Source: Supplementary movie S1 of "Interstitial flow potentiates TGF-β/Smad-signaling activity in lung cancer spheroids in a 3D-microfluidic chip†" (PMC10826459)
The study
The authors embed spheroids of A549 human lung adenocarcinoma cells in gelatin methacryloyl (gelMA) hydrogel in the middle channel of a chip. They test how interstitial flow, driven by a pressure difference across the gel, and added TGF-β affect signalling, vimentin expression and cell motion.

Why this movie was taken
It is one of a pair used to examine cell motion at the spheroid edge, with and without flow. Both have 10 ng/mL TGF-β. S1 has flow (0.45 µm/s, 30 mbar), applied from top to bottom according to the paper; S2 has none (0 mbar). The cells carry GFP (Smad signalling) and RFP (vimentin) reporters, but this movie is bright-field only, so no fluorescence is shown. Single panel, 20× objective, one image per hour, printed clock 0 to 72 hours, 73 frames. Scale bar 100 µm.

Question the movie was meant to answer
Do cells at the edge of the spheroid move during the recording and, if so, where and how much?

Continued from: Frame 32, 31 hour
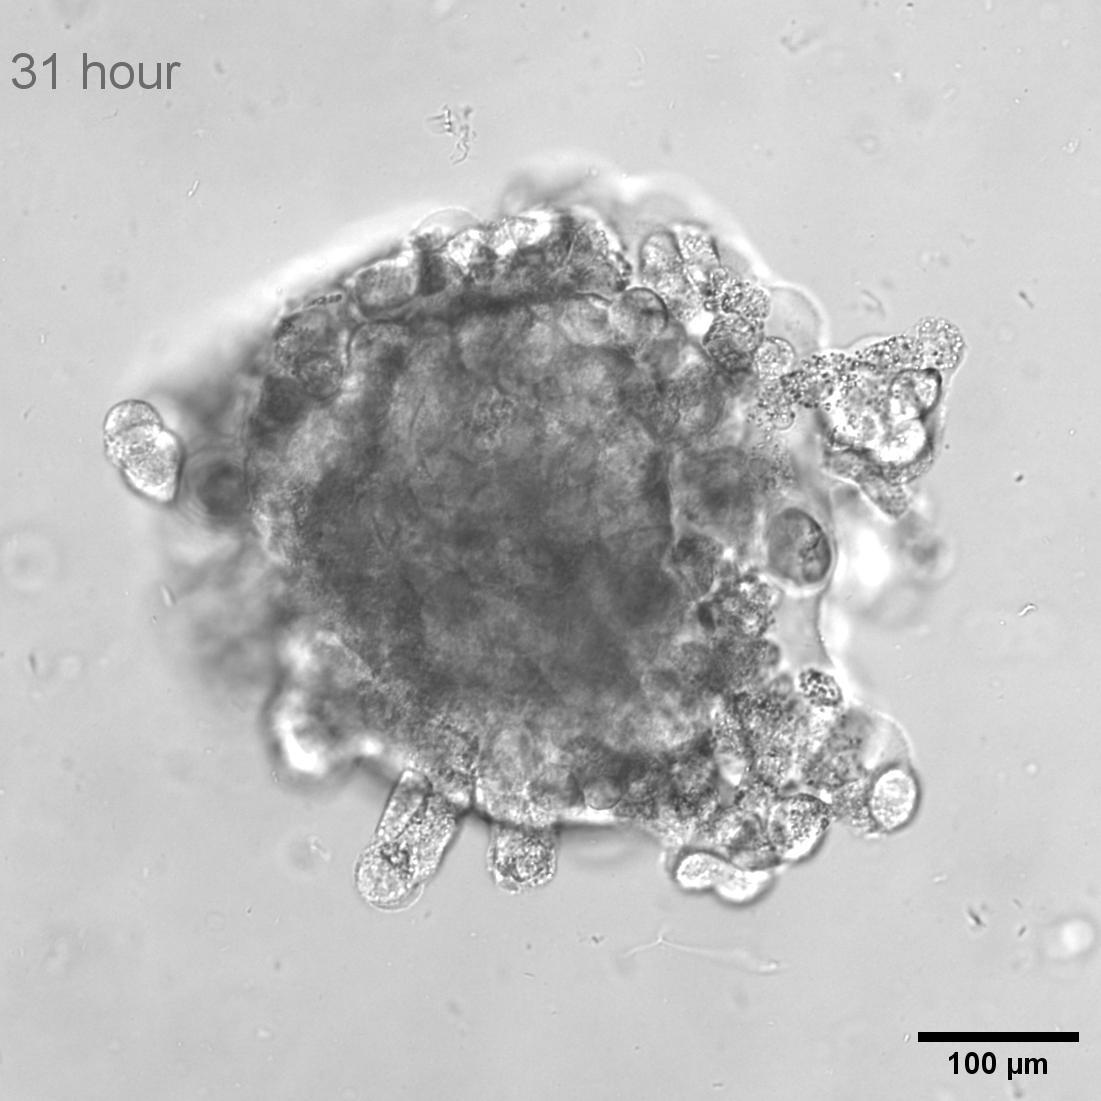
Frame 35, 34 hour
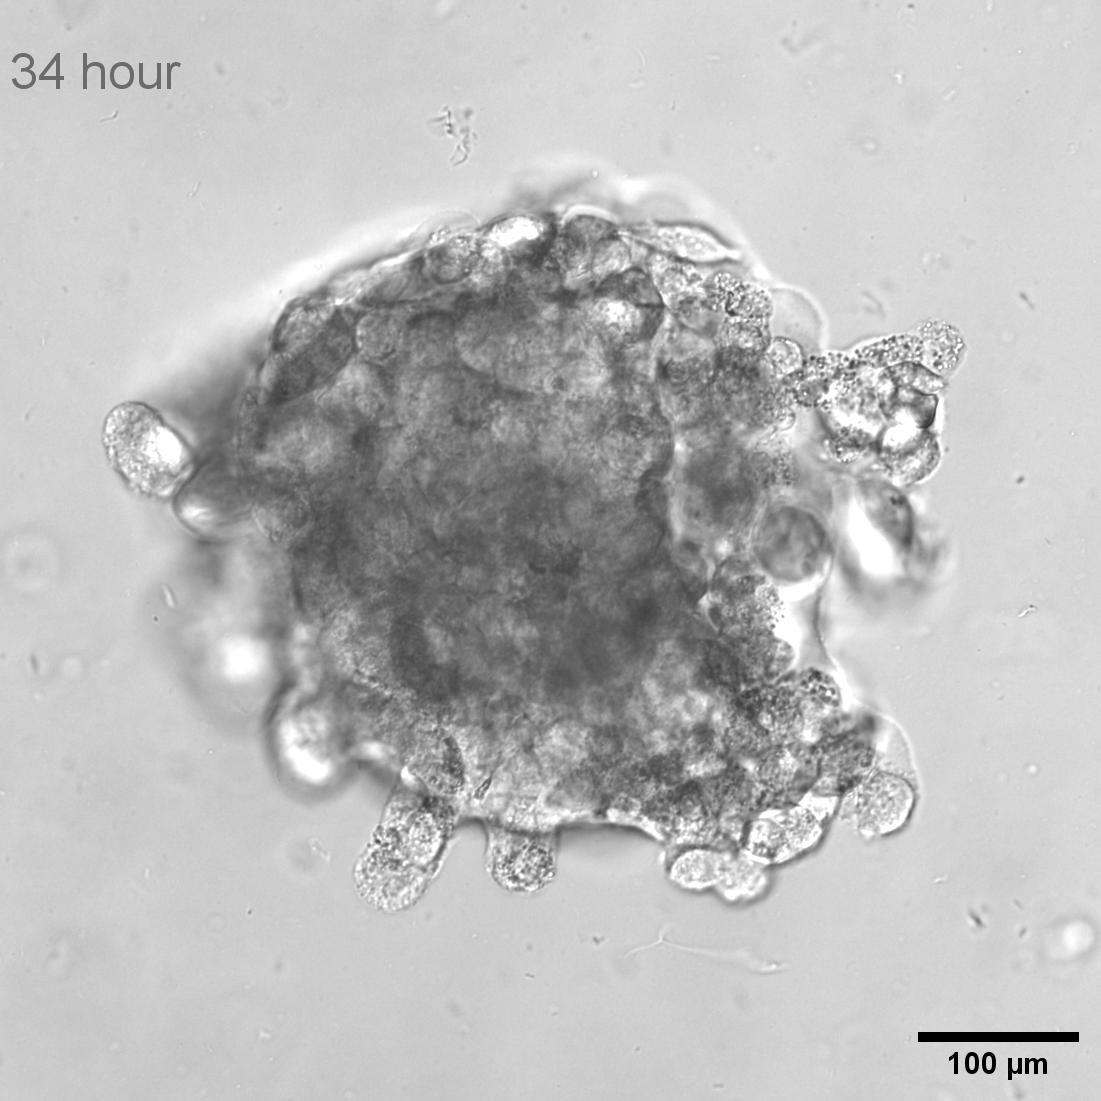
Rim cells are elongating and changing partners, and one may now be leaving the large lobe. Its granular lower point persists at 32 hours, rounds into a distinct cell at 33, and by 34 a gap separates the lobe from a similar body beside the out-of-focus cells below. This is probably a cell releasing its neighbours and moving into an adjoining pocket, though a focus change could reveal a body already there. The lobe's edge has retreated, so the 31-hour point was not a lasting protrusion.

At the upper border, a cell narrows at 32 hours, then stretches into a spindle along the gel wall. TGF-β-driven EMT could contribute, but spreading in a preserved space is enough to explain it, and one shape does not establish EMT.

The two chain cells lose their visible boundary, suggesting tight contact rather than proven fusion. The upper core seam disappears by 33 hours, weakening my earlier reading of it as stable sorting, although the border facing the lobe persists. The lower bulge tips still do not advance.

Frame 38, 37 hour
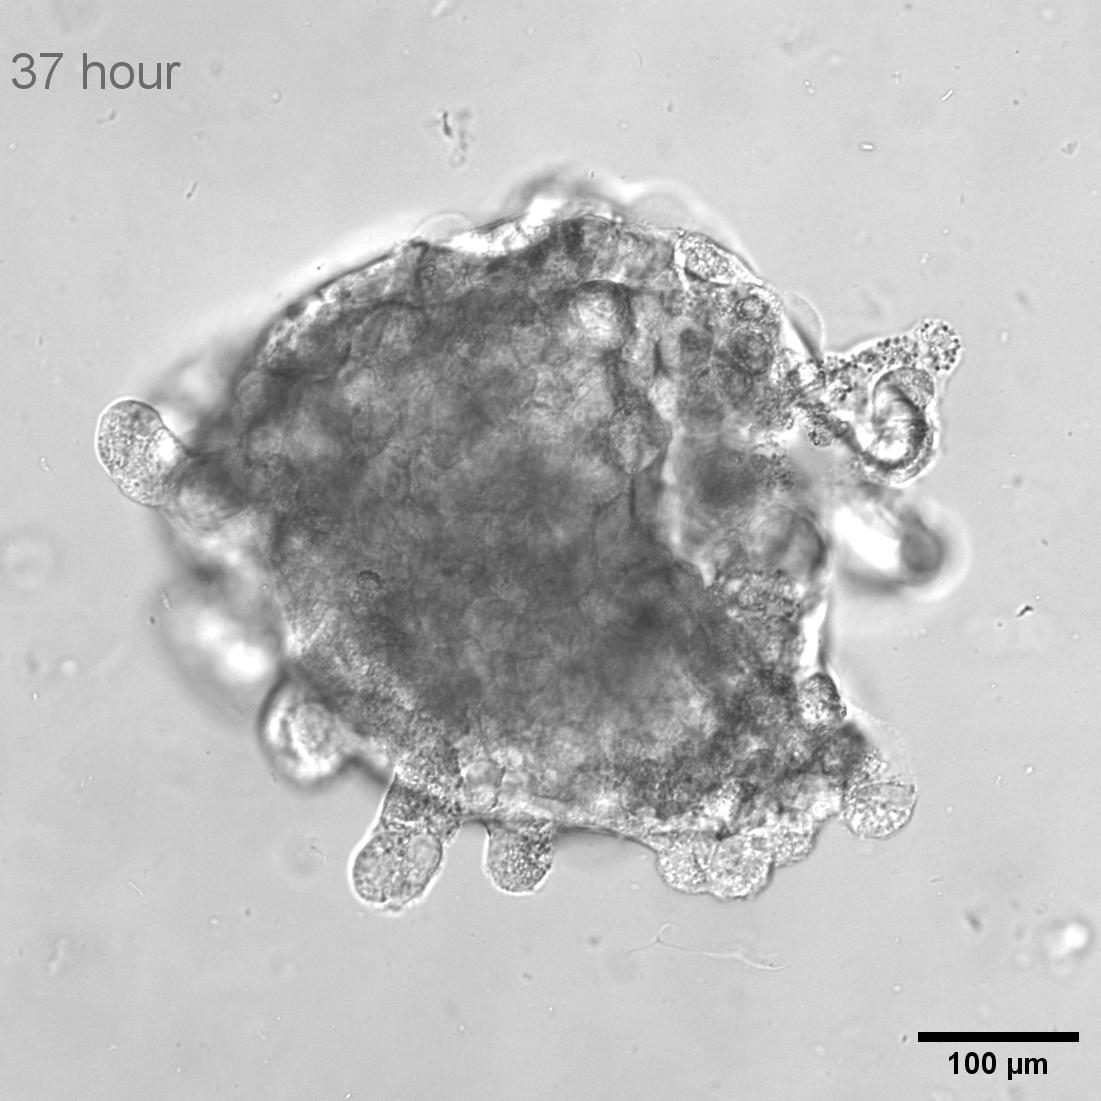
The edge cells keep changing shape and contacts inside existing pockets, and the large lobe is thinning from within. By 37 hours its clustered cells have drawn into a curled shape along the pocket wall, leaving clear space between two granular strands that reach back to the spheroid. Contraction and adhesion to the gel wall probably drive this; the dark granules at the stationary tip could mark stressed or dying material.

The blurred body below the lobe lies about 20 µm farther out by 35 hours, then stays put. This fits a released cell settling in an adjoining pocket, but defocus keeps identity and path uncertain.

The spindle at the upper border broadens into an oval cell, favouring reversible spreading over a lasting EMT shape. Along the lower border, round cells near the corner flatten together, while the column's end cell regains a distinct outline, arguing against fusion at 28 hours. The lower tips do not advance, so local remodelling still outweighs invasion.

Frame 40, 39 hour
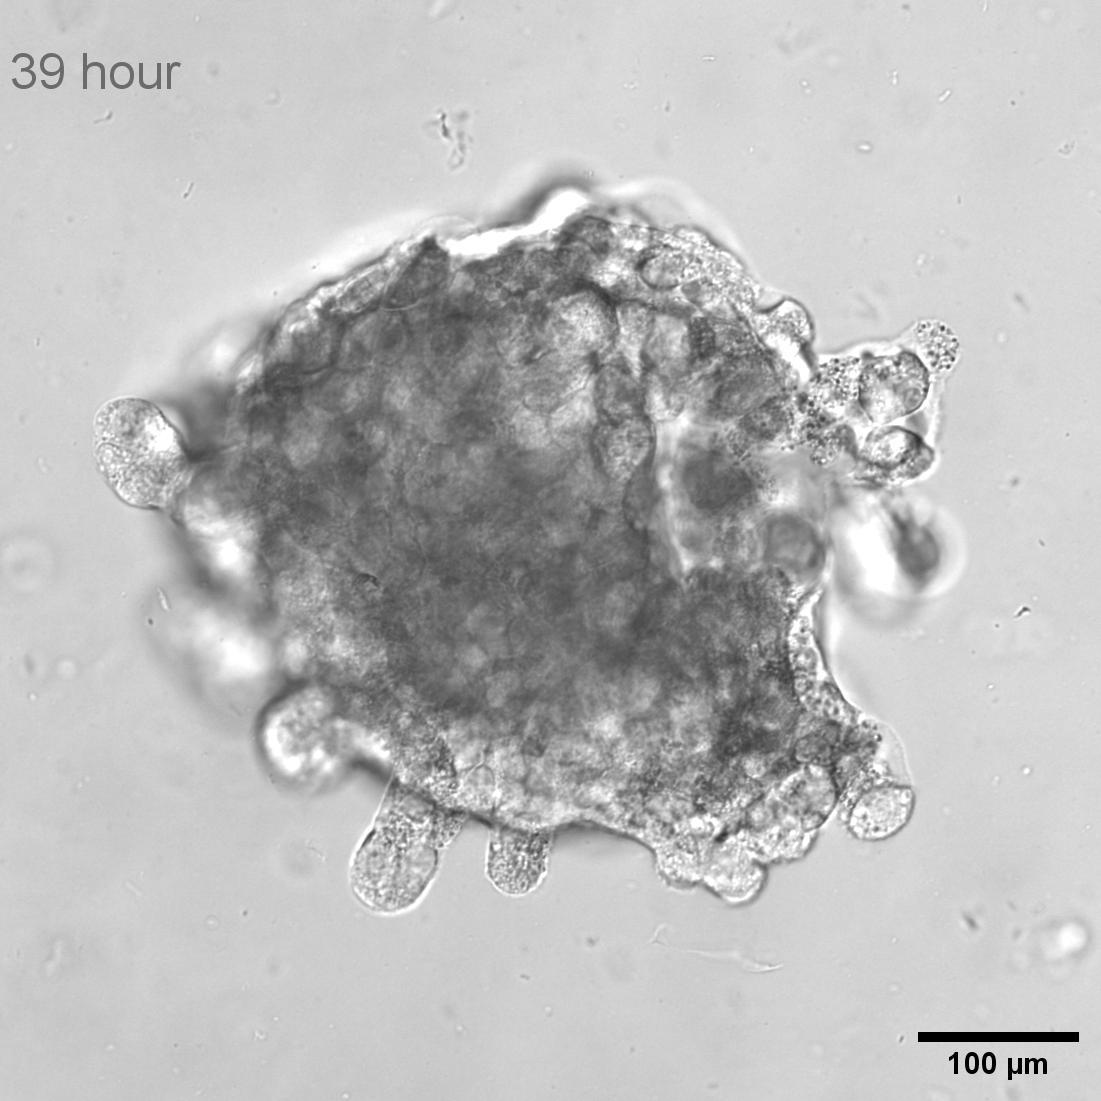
The edge cells are moving quickly into empty spaces along the gel wall, within the spheroid's existing outline. Between 38 and 39 hours, granular cell material fills the gap on the flank between lobe and corner. The round cell at the gap's lower end has probably spread about 50 µm along the wall, though a neighbour could have emerged from the rim. In the same hour, a round cell enters the clear dome on the upper border beside the lobe, the footprint left by a shrinking cell in the first hour, so an emptied gel pocket can stay open for more than a day and then be reused.

The lobe's curled mass separates into two rounded bodies by 39 hours, so it was probably two tightly pressed cells whose contacts then loosened. The granular tip stays put. At the corner, the flattened end cell rounds up, while the middle lower bulge's neck broadens again. Reversible adhesion and actomyosin contraction explain these changes without requiring EMT. The bulge tips do not advance, and the blurred body below the lobe stays in place, so gel invasion remains unproven.

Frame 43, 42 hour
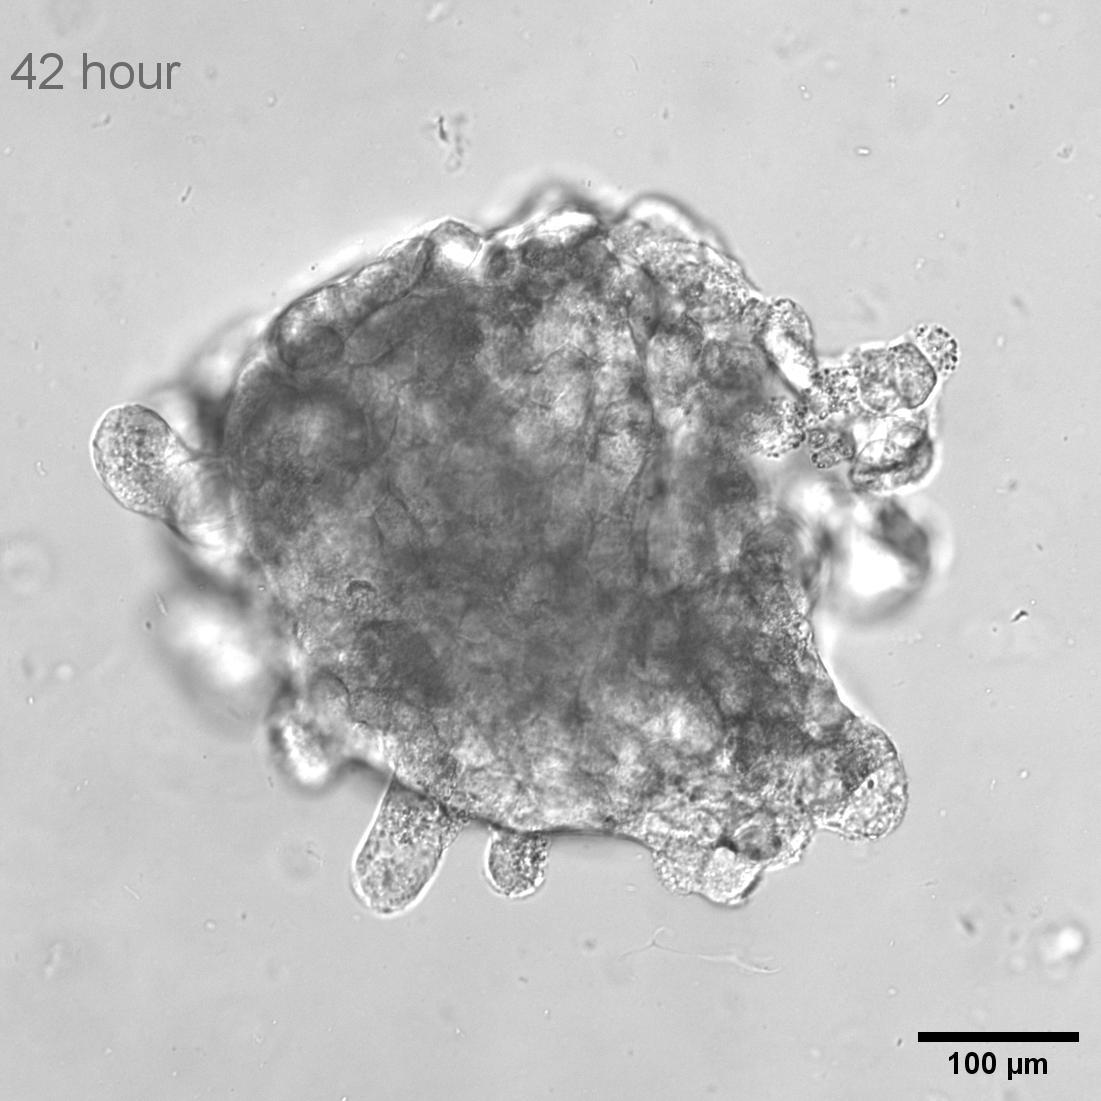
The core and rim at the corner are expanding into empty gel pockets, so the spheroid fills its existing outline more completely. By 40 hours, granular cells enter the clear dome beside the corner's round end cell, and by 42 they form one smooth bulge with no further reach. Farther up the flank, the thin granular strip gives way to a narrow gap at 40–41 hours, then the darker mass lies flush against the wall. Cell spreading, adhesion and pushing from behind probably close these spaces; TGF-β could help, but this image cannot show it.

The curved border facing the lobe fades as cells and dark material occupy the space beyond it, so my earlier reading of lasting core–rim sorting looks too strong, although focus may contribute.

The cell in the upper dome elongates to fill it, while the lobe's tip stays put. The blurred body below drifts about 10–15 µm back toward the spheroid, arguing against steady escape. The lower bulge tips do not advance.

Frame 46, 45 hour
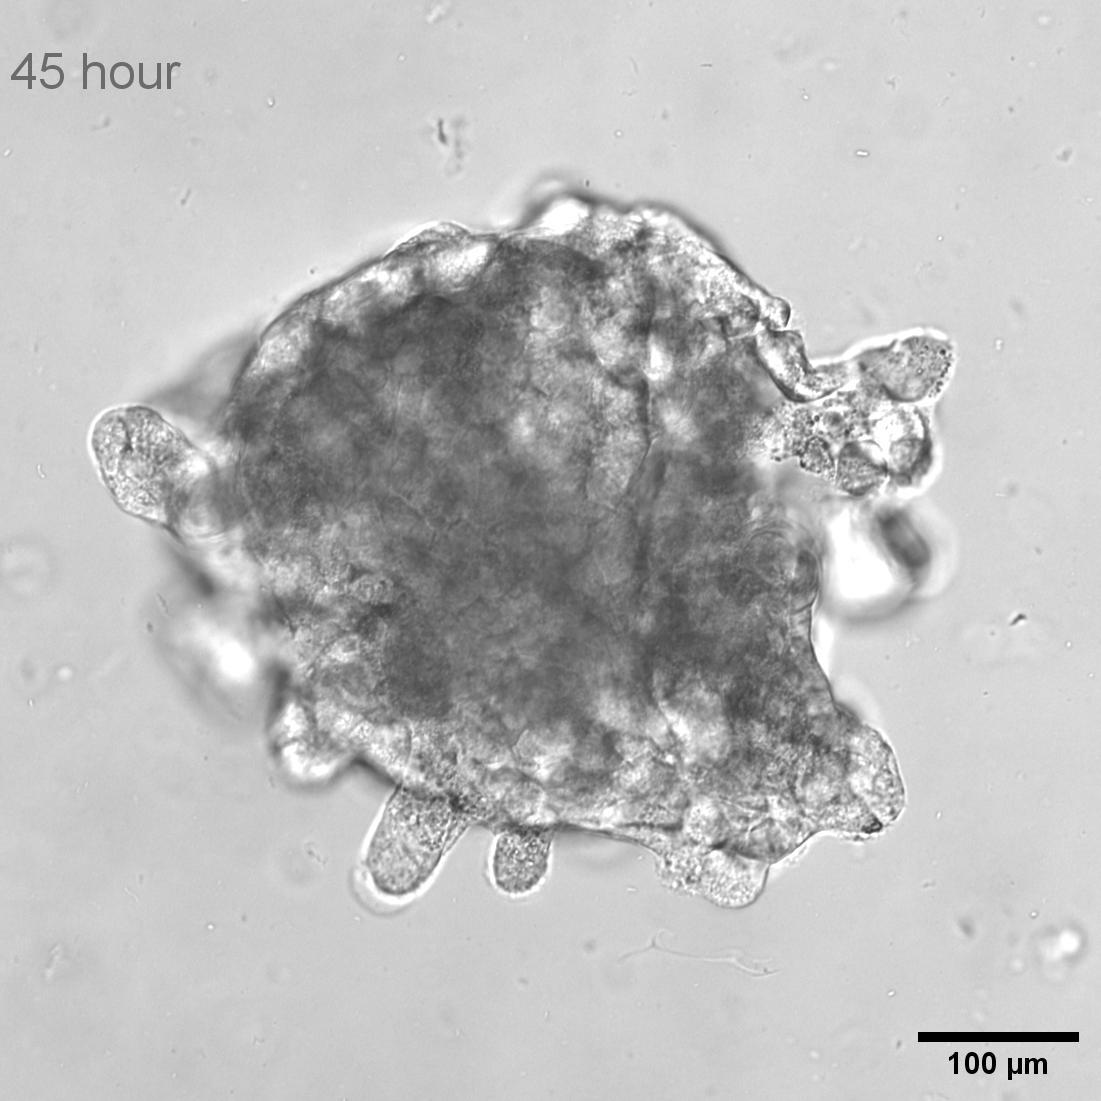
The rim cells keep cycling between spreading and withdrawal inside fixed gel pockets. Along the upper border opposite the lobe, separate rounded cells flatten from 43 hours into a smoother layer against the gel wall, probably as adhesion to gel and neighbours outweighs cortical tension, though focus may blur their boundaries. Beside the lobe, the cell in the upper dome stretches into a hook toward the lobe's base.

Within the lobe, a smooth cell elongates into the granular tip and fills it by 45 hours without extending it. The granules there were therefore probably loose or compressible material, which this cell may have displaced or engulfed.

At the lower border, the column's end cell becomes distinct by 44 hours, then pulls back about 10 µm, leaving a clear cap in the gel, while the neighbouring ball's neck broadens. The corner mass also shrinks and reopens a clear dome along its flank, so the filling at 42 hours was not lasting. No net downstream advance is visible.

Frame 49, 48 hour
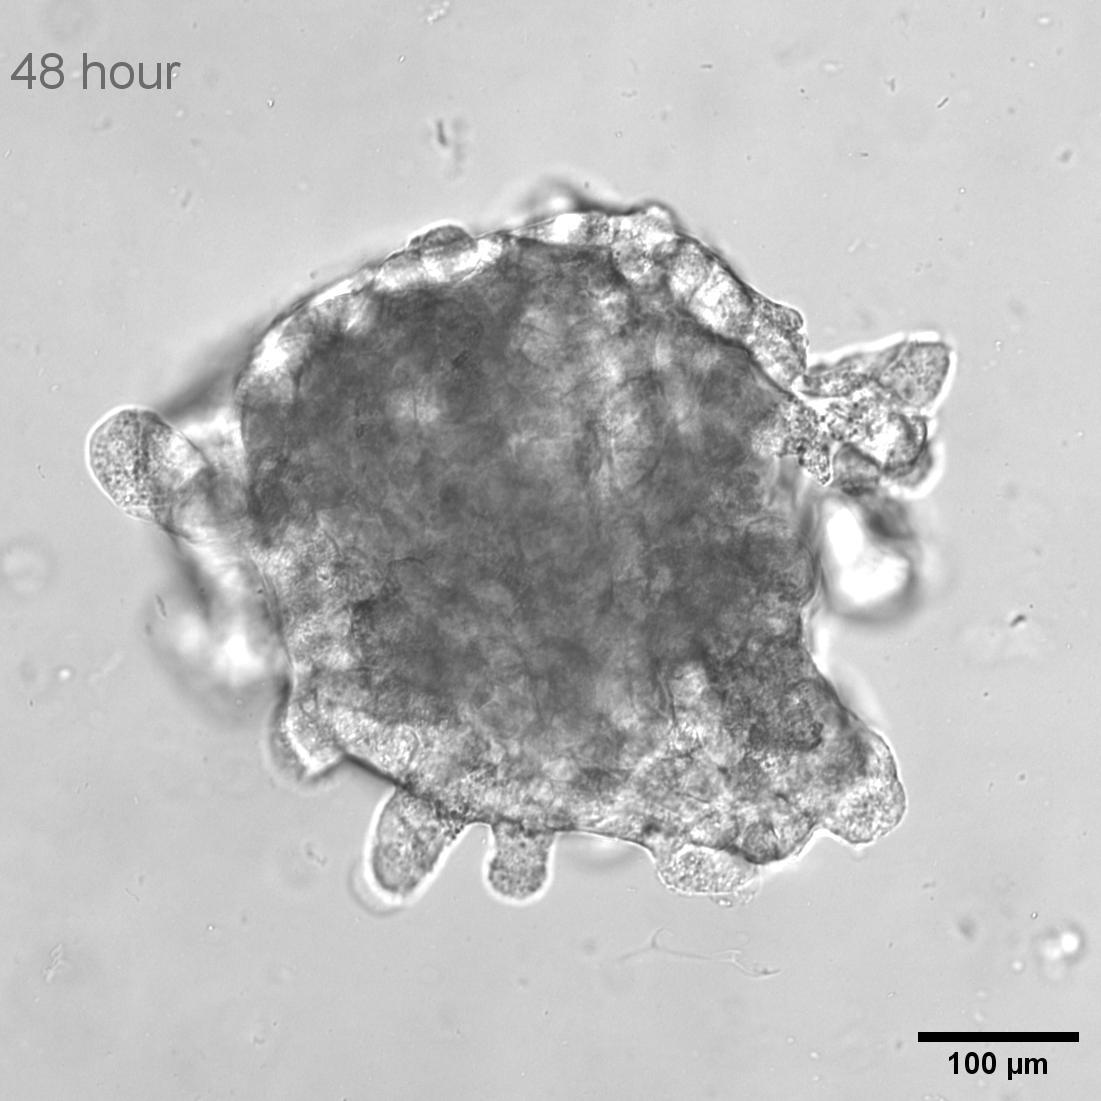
The spheroid's core is again separating from a layer of rim cells, so sorting looks reversible rather than absent, as my 42-hour correction might imply. By 47–48 hours a smooth dark border runs inside the upper rim and down toward the lobe, with distinct round cells lined up between it and the gel wall. Core cells probably tighten their contacts while rim cells round up, though focus may sharpen the border.

Beside the lobe, the hooked cell lasts until 47 hours, then broader granular cell material occupies that pocket. Another clear dome on the upper border fills with a dark cell by 47 hours. Near the lower corner, the end cell draws back about 15 µm, leaving granular remnants in its pocket, while the corner itself refills.

The lobe's round cells press into an irregular cluster, and the blurred body below shifts back toward them between 47 and 48 hours, further weakening the case for escape. The lower bulge tips do not advance, so exchange within existing pockets still predominates.

